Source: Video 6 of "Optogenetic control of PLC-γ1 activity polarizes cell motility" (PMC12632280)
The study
The authors use blue light to recruit PLC-γ1 to the plasma membrane (iLID/SspB pair) in Plcg1-null mouse embryonic fibroblasts, and test how different PLC-γ1 variants affect cell edge movement.

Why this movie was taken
It compares five cell lines, one per column: Halo (HaloTag-SspB control without PLC-γ1), WT, S345F (cancer-associated activating mutation), S345F Y783F (Tyr783 cannot be phosphorylated) and S345F H33FA (apparently a label typo for S345F/H335A, designed to be lipase-dead). Top row: confocal images, apparently inverted grey (darker = more signal), of the Halo-tagged protein labelled with JF646. Bottom row: cell mask compared with the frame just before photoactivation; red = protruded pixels, blue = retracted, tan = common, black line = pre-activation outline. Dashed blue box: region lit at 488 nm (typically 27 × 27 µm). Light on/off times are not stated for this movie. Images every 15 s; clock in mm:ss, 00:00 to 20:12. Scale bar 20 µm.

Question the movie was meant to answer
Does local recruitment of each variant change the cell edge, and if so where, and how do the lines differ?

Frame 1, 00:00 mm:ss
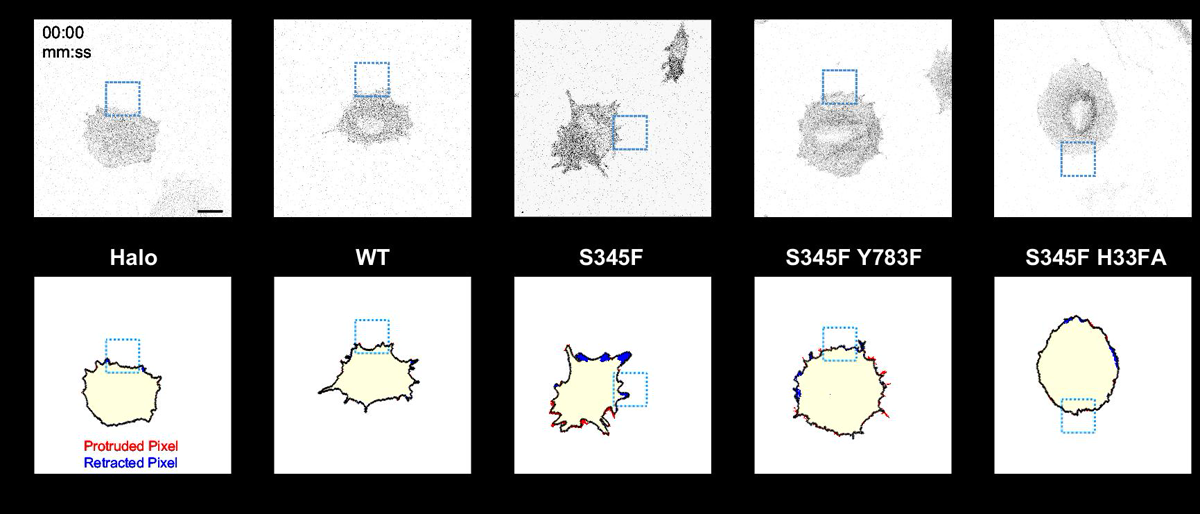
These Plcg1-null fibroblasts have lost their own PLC-γ1, so any phospholipase activity of this isoform must come from the Halo-tagged variant. PLC-γ1 normally sits autoinhibited in the cytosol. Activated receptors recruit it to the membrane and phosphorylate Tyr783, releasing its catalytic core to cleave PIP2 into IP3, which releases calcium, and DAG, which activates PKC. Both products, and PIP2 loss itself, can reshape actin and adhesions. Here blue light replaces receptor recruitment: membrane iLID captures SspB, asking whether location alone suffices or whether opening of the autoinhibitory interface by S345F [PMC12457681], Tyr783 phosphorylation and lipase activity are also needed.

At 00:00 the system is unrecruited. The tagged proteins spread through each cell body, leaving paler centres, probably nuclei, in every line but Halo. The H33FA centre is ringed by its densest signal, and the S345F one lies close to the boxed side. No variant is concentrated at the edge inside its box. Shapes already differ, from the spiky S345F cell to the smooth, oval H33FA cell, but one cell per line cannot link shape to genotype.

The edges are not static. No light is on yet, so S345F's "retracted" upper margin is membrane it will gain before the reference frame, and its "protruded" lower fringe will be lost: spontaneous movement against which any light response must be judged.

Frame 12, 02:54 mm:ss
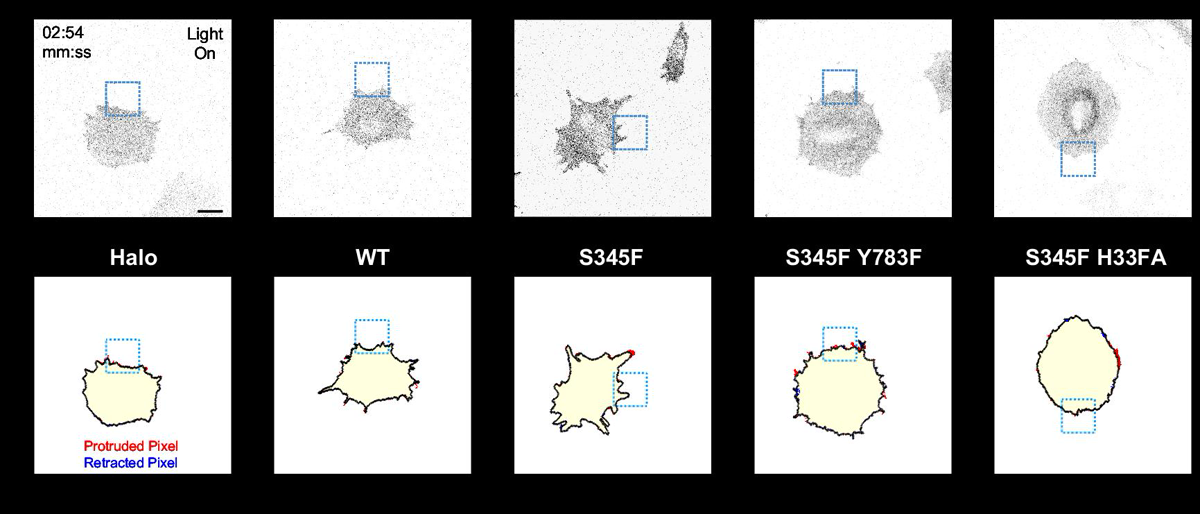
Blue light came on by 02:39, and the tagged proteins are starting to collect at the lit edge, ahead of any clear change in shape. The boxed margin already holds about twice its earlier signal in Halo and roughly half as much again in S345F, S345F Y783F and H33FA; in WT the rise is only about a quarter, close to its frame-to-frame noise. Light opens iLID to expose its SspB-binding peptide, so nearby cytosolic protein is captured within seconds (half-time about 5 s in HeLa cells [PMC10393062]). Because Halo without PLC-γ1 also accumulates, this reports the recruitment tool working, not lipase activity.

Before light, the S345F cell built out its upper margin and pushed a spike from its upper corner, confirming the earlier reading of those "retracted" pixels as spontaneous growth. That spike is still lengthening outside the box, and S345F's boxed spikes also predate the light, so neither is evidence of a response. H33FA's flank likewise continues its earlier outward drift. Any remodelling by PIP2 cleavage and actin probably needs longer to appear.

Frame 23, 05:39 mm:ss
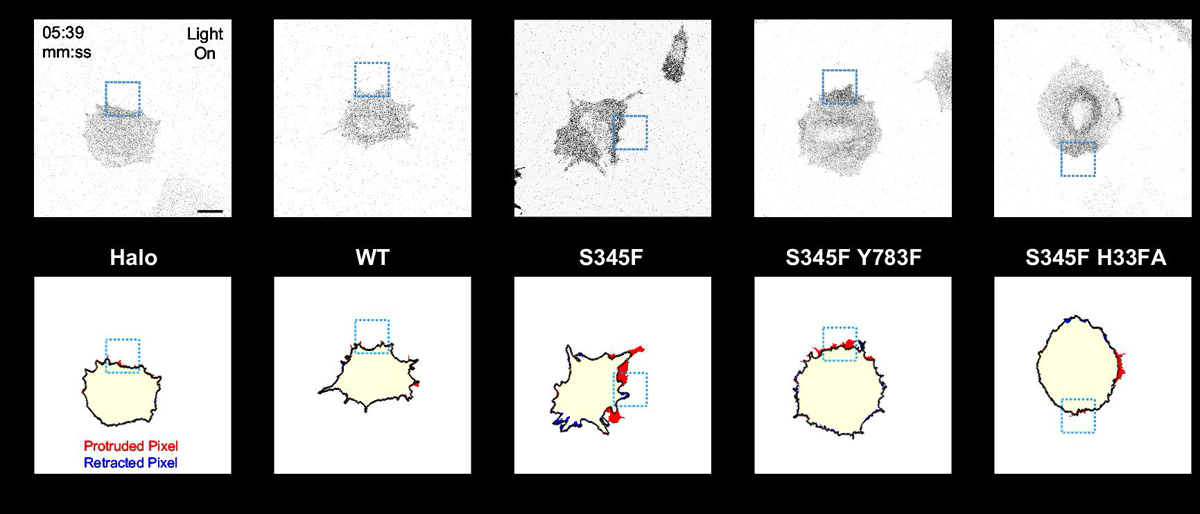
The S345F cell is now extending toward the light, about two minutes after recruitment became visible, which fits signalling through actin rather than recruitment alone. A small lobe starts just below the box from about 03:39. From about 04:39 a broad sheet, dense in recruited protein, fills the bay under the upper spike, both just above the box and in its upper part. The lit spikes barely lengthen, and one pulls back slightly. Small retractions on the far side hint at polarization, although the cell was already losing membrane there before light.

S345F Y783F also pushes out within its box, from about 03:54, where the protein is concentrating. Tyr783 phosphorylation may therefore be dispensable once S345F is at the membrane, though this edge was already ruffling.

Halo and WT barely move, and the WT edge gains little protein. H33FA gathers protein at its lit edge, now well over twice its earlier signal, with little protrusion, and its growing flank lies outside the box. This fits a need for lipase activity: PIP2 cleavage could release cofilin, or DAG–PKC could locally relax myosin. Neither is imaged, and these are single cells.

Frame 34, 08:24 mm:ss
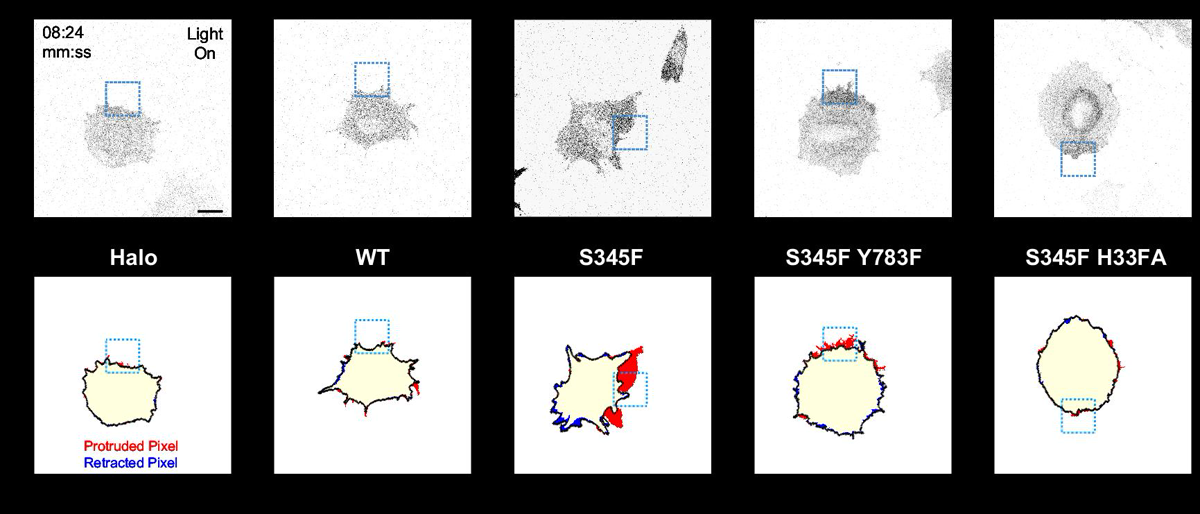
The S345F cell is turning a local edge response into whole-cell polarity. Its sheet, dense in recruited protein, fills the bay beneath the upper spike and spreads through the upper half of the box, where protruded area more than triples, while the lobe just below the box enlarges. Retractions on the opposite side deepen. In fibroblasts chemotaxing to PDGF, DAG concentrates in the protrusions facing the source and PLC–PKC regulation of myosin IIA is essential [PMC7164671]; a similar front–rear imbalance probably operates here, though neither lipid nor myosin is imaged.

S345F Y783F advances less steadily: a broad lobe peaks inside its box around 07:24, then partly collapses into a ragged edge that still lies beyond the old outline. Actin-driven protrusion with weak adhesion could explain this. Protrusion also appears on its shoulder outside the box.

The H33FA flank has largely withdrawn, supporting its reading as spontaneous drift, while its lit edge, at about three times its earlier signal, gains only a small bump. Halo and WT still show only minor edge fluctuations. WT has gained at most about a third more protein at its boxed edge, so its quiet edge cannot yet show that membrane location is insufficient.

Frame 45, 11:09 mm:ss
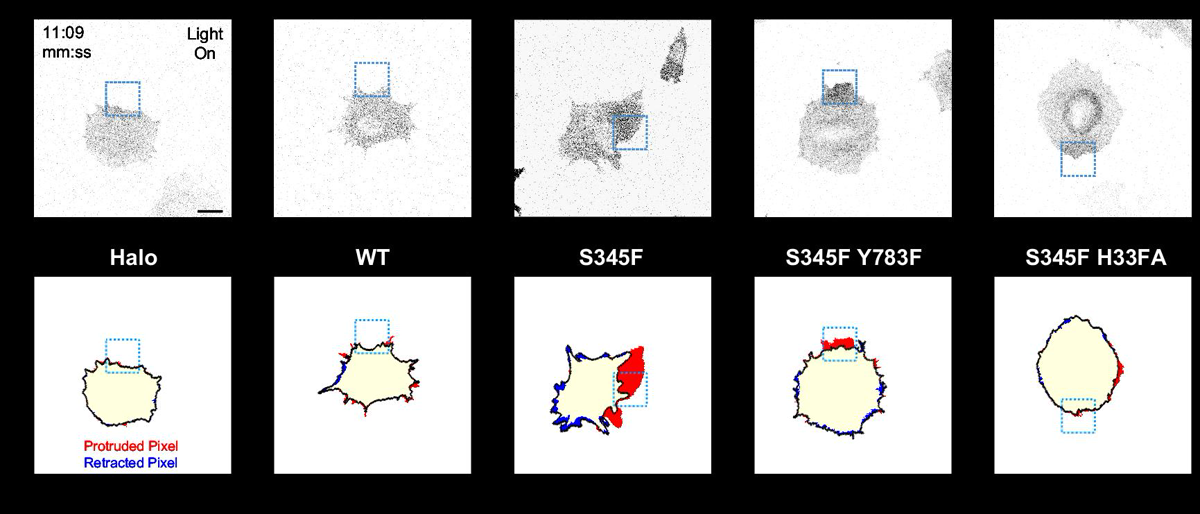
The S345F Y783F edge is cycling rather than steadily advancing, and its protrusion is becoming confined to the lit zone. By 08:54 the collapsed lobe leaves thin spikes, probably retraction fibres or filopodia. Membrane then refills between them into a compact, protein-dense lobe by 10:39, its largest so far, which shortens and darkens along its front by 11:09, perhaps as a ruffle folding back. The earlier shoulder protrusion has mostly withdrawn and small retractions persist around the flanks. This regrowth inside the box strengthens the case for a light-driven response without Tyr783 phosphorylation, though weak adhesion remains a guess.

The S345F sheet instead keeps growing, both above the box and deeper into it, where the protruded area rises by about two thirds, while its lower lobe stops growing. Membrane lost at the rear roughly doubles, so the cell is pulling in behind as it extends in front, as expected if the two ends are coupled.

The H33FA flank swells again outside its box, while its lit edge, still enriched in protein, barely advances. Its flank therefore fluctuates independently of recruitment. Halo stays near its old outline, and WT shows only small spikes and retractions.

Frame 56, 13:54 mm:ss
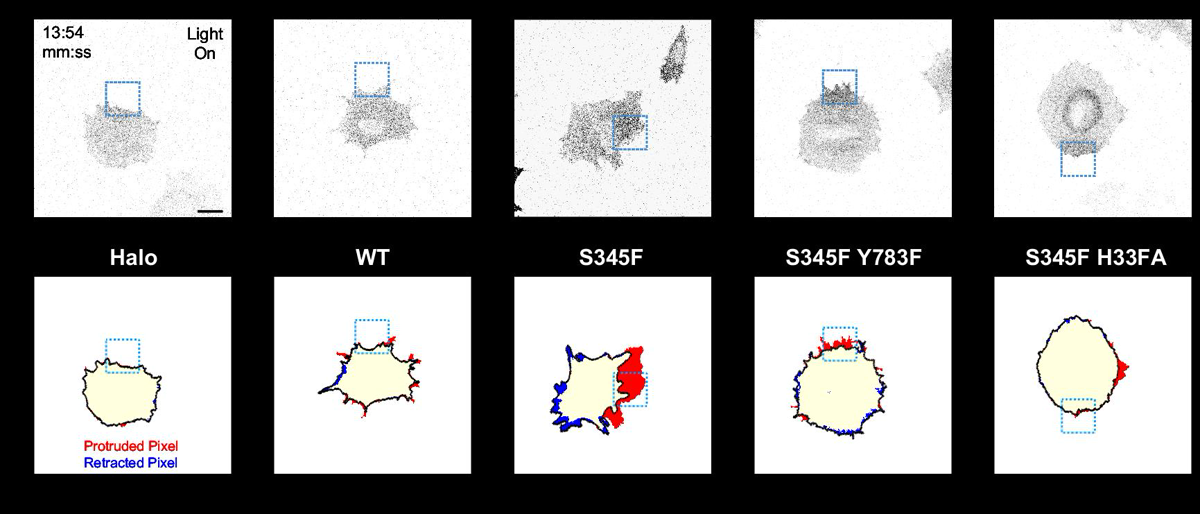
The S345F cell is now concentrating its front in the lit zone. Its protein-dense sheet bulges further outward and downward, with its new ground mostly in the lower half of the box, while the sheet above the box pulls in slightly after about 12:09, leaving the upper spike more distinct. Growth inside the light alongside loss outside it is better evidence of spatial guidance than the earlier growth across the box border. The lower lobe is unchanged and rear retraction increases further, so the cell deepens its polarity, perhaps through sustained PIP2 cleavage and DAG signalling.

S345F Y783F stays responsive but gains no lasting ground. Its lobe collapses to spikes by 11:39, partly refills by 13:24, then turns ragged again, covering less area than at 11:09. Protein remains dense throughout, so lost recruitment is unlikely to cause the collapse; unstable adhesion or contractile pullback could.

The H33FA flank bulges further outside its box while its protein-rich lit edge hardly moves, again separating recruitment from protrusion. Halo and WT show no sustained advance at their lit edges.

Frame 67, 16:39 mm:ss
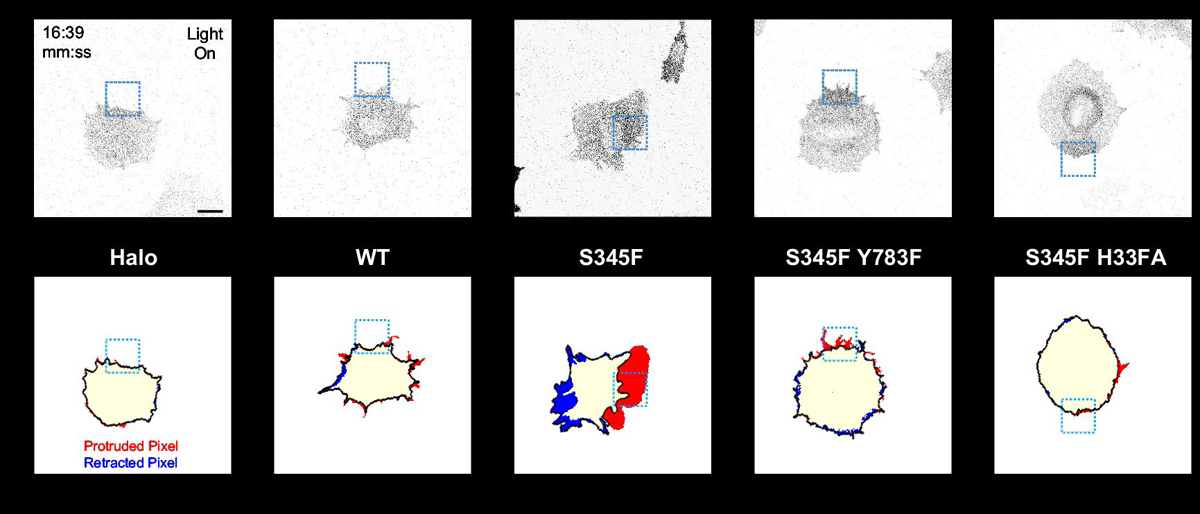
The S345F cell is now shifting its whole body toward the light side rather than only building a front. Its outline's centre, after moving little from about 12:09 to 14:09, advances roughly 4 µm by 16:39, and the pale central region, probably the nucleus, shifts the same way. The protein-dense sheet advances through the lower box to cover nearly all of it, and widens above it from about 14:54. The opposite margin retracts steeply, most clearly after 15:39. This regrowth above the box weakens my earlier reading that the front was narrowing to the lit zone. Recruited protein or its lipid products may spread beyond the box, or an established front may sustain itself through actin assembly, while myosin contraction probably pulls in the rear.

S345F Y783F loses part of the membrane between its spikes by 16:39, leaving a lower base with thin, partly curved projections although protein remains dense at that edge. Continued recruitment therefore does not guarantee a stable sheet; whether the missing phosphorylation contributes is uncertain from one cell.

The H33FA flank bulge shrinks to a narrow projection, again without much advance at its lit edge. Halo stays near its old outline, while WT accumulates small spikes and retractions elsewhere around its edge, with almost no gain at its lit edge.

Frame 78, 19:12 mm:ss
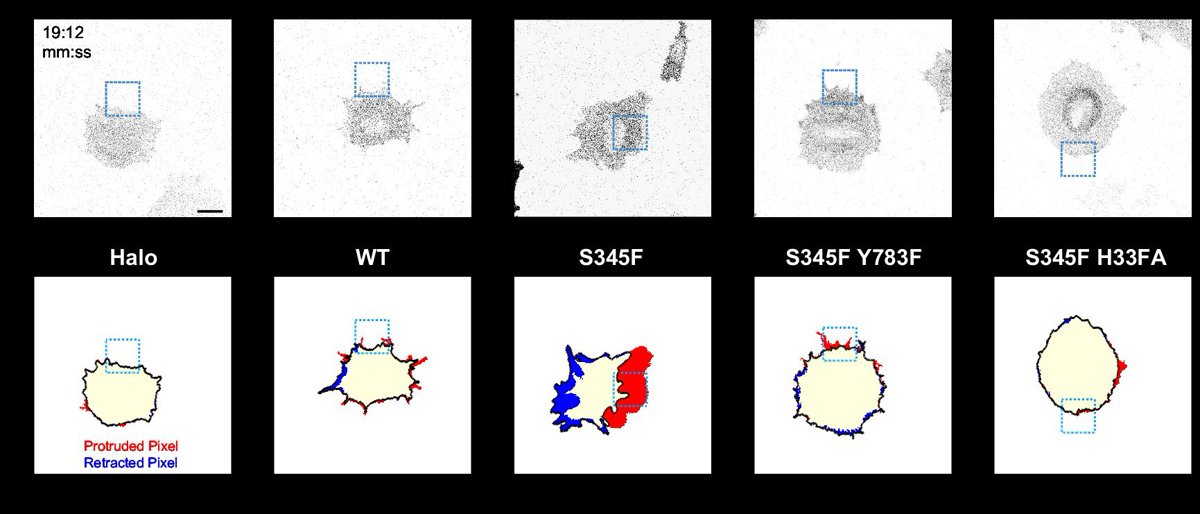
Blue light has now gone off, between 17:39 and 17:42, and the membrane is releasing the captured protein. iLID refolds over its peptide in the dark, with a release half-time of about 20 s in HeLa cells [PMC10393062], so SspB fusions drift back to the cytosol. Halo's boxed margin loses its enrichment within about 45 s, the H33FA crescent fades almost completely by 19:12, and S345F Y783F's dense edge thins.

In the S345F cell, the boxed signal falls too, and the pale region that had been moving toward the light, probably the nucleus, now stands out inside the box. Yet the sheet holds its area, the lobe below the box still enlarges, and the opposite margin keeps retracting. A minute and a half without light is not enough to undo the polarity: lingering DAG, assembled actin, new adhesions or ongoing rear contraction could carry it on, and residual recruitment is possible.

S345F Y783F still carries short spikes but loses the little membrane left between them, though that collapse began before the light went off. The H33FA flank bulge persists and slightly enlarges, consistent with its independence from light. Halo and WT only fluctuate at their formerly lit edges.

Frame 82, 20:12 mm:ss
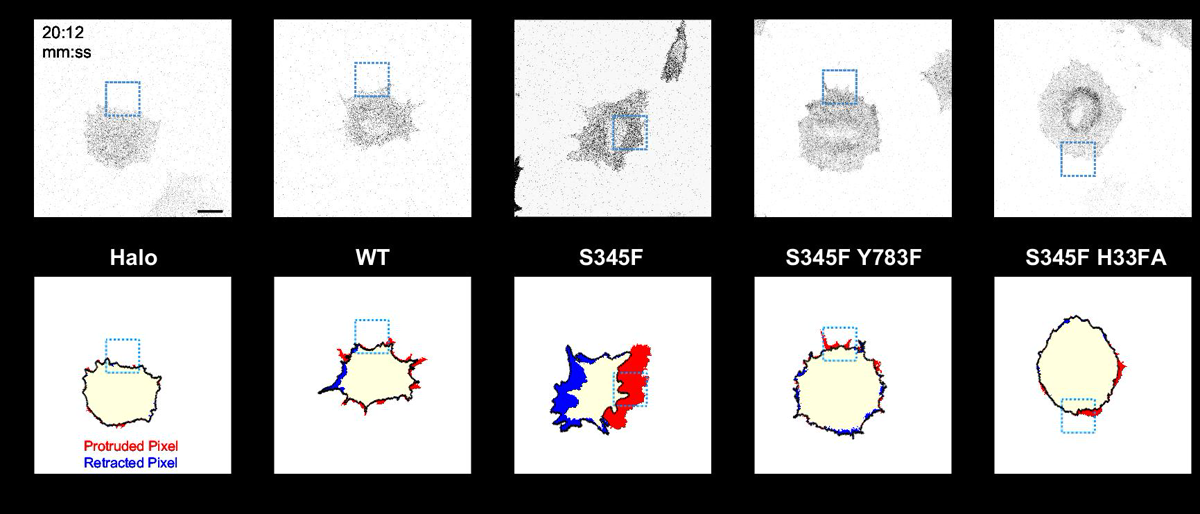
The S345F cell keeps its polarity two and a half minutes after the light went off, but its front has stopped advancing while its rear keeps pulling in. The sheet inside the box loses a thin strip at its outer margin, the lobe below it shrinks slightly, and the opposite margin retracts substantially further, so the cell's outline becomes smaller overall. Protrusion has thus stalled before rear retraction. Assembled actin and adhesions probably hold the front longer than recruitment lasts, while myosin contraction, not imaged, may go on pulling the rear. The pale patch stays clear inside the box, which fits a nucleus carried forward with the cell body and excluding protein that has returned to the cytosol.

S345F Y783F loses more of its dense edge signal and keeps only spikes, with no new lobe. H33FA builds a small bulge at its formerly lit edge, larger than any it made there in the light, after its recruited protein had faded, so this is probably spontaneous movement. Halo and WT still only fluctuate.

Across these single cells, the recruited tag alone gave no sustained advance, and WT was recruited too weakly to test location alone. Activated S345F gave lasting polarity, S345F Y783F unstable protrusion, and the putative lipase-dead variant little response during light, consistent with a need for PIP2 cleavage.

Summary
PLC-γ1 is normally autoinhibited in the cytosol. Here lit iLID captures the SspB-tagged variants at one edge of Plcg1-null fibroblasts, bypassing receptor recruitment. Cleavage of PIP2 into IP3 and DAG could then reshape actin, adhesion and myosin, none of which is imaged. Light came on by 02:39. By 02:54 the lit edge held about twice its earlier signal in Halo and about half as much again in the three S345F variants; later it reached two- to threefold in those variants, but rose only about a third in WT. S345F Y783F began protruding from about 03:54, and S345F from about 03:39 beside the box and 04:39 within it. The S345F cell built a lasting, protein-dense sheet that filled most of the box while its opposite side retracted, steeply by 16:39; by 17:39 its outline's centre had moved about 13 µm and its probable nucleus followed. S345F Y783F cycled through lobe, collapse and refilling, then kept mostly spikes. Halo and WT only fluctuated, and H33FA moved mainly at an unlit flank. After the light went off, between 17:39 and 17:42, recruitment faded, yet S345F remained polarized at 20:12 and its rear was still retracting.

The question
The movie answers it partly. S345F recruitment is followed by protrusion in and beside the box and retraction opposite (05:39, 11:09, 16:39). At 17:39 it had gained about 490 µm² inside the box, against less than 10 µm² in Halo, WT and H33FA. S345F Y783F protrudes mainly within the box but unstably, with about 190 µm² at 10:39 and 90 µm² at 17:39. H33FA gains little at its lit edge despite recruitment as strong as S345F's. This fits a need for lipase activity, with Tyr783 phosphorylation dispensable for protrusion but possibly important for its stability. However, there is one cell per line, S345F was already moving before light, and expression may differ. WT recruitment was weak, so its quiet edge cannot prove that recruitment is insufficient or that the activating mutation is required. In the study's other recordings, further S345F cells also extended near the light and retracted elsewhere, which makes chance less likely.

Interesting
1. The S345F front stalls after recruited protein falls, but the rear keeps retracting, from about 510 µm² lost at light-off to about 710 µm² at 20:12. Assembled actin, adhesions or lingering DAG may hold the front while contraction continues behind. Persistence is clear for two and a half minutes in this cell; the cause is a guess. Longer dark periods with actin, adhesion, myosin and DAG reporters would test it.

2. S345F Y783F collapses while its protein remains dense at the edge. Adhesion may fail, contraction may win, or lipid output may fluctuate. The collapse is clear, but its link to Tyr783 is uncertain. Imaging paxillin, myosin and DAG across many expression-matched cells would help.

3. S345F protrusion spreads above and below the box, and the rear retracts far from it. Diffusing lipid products, spreading recruitment, calcium or membrane tension could couple these regions, though some rear retraction began before light. In the study's other recordings, single S345F cells given the PKC inhibitor Gö6976 or the calcium chelator BAPTA-AM still protruded, but less, and barely retracted, which hints that PKC and calcium help couple front to rear. Confidence is moderate. Imaging calcium and myosin while the box is moved, with and without these drugs, could separate the routes.

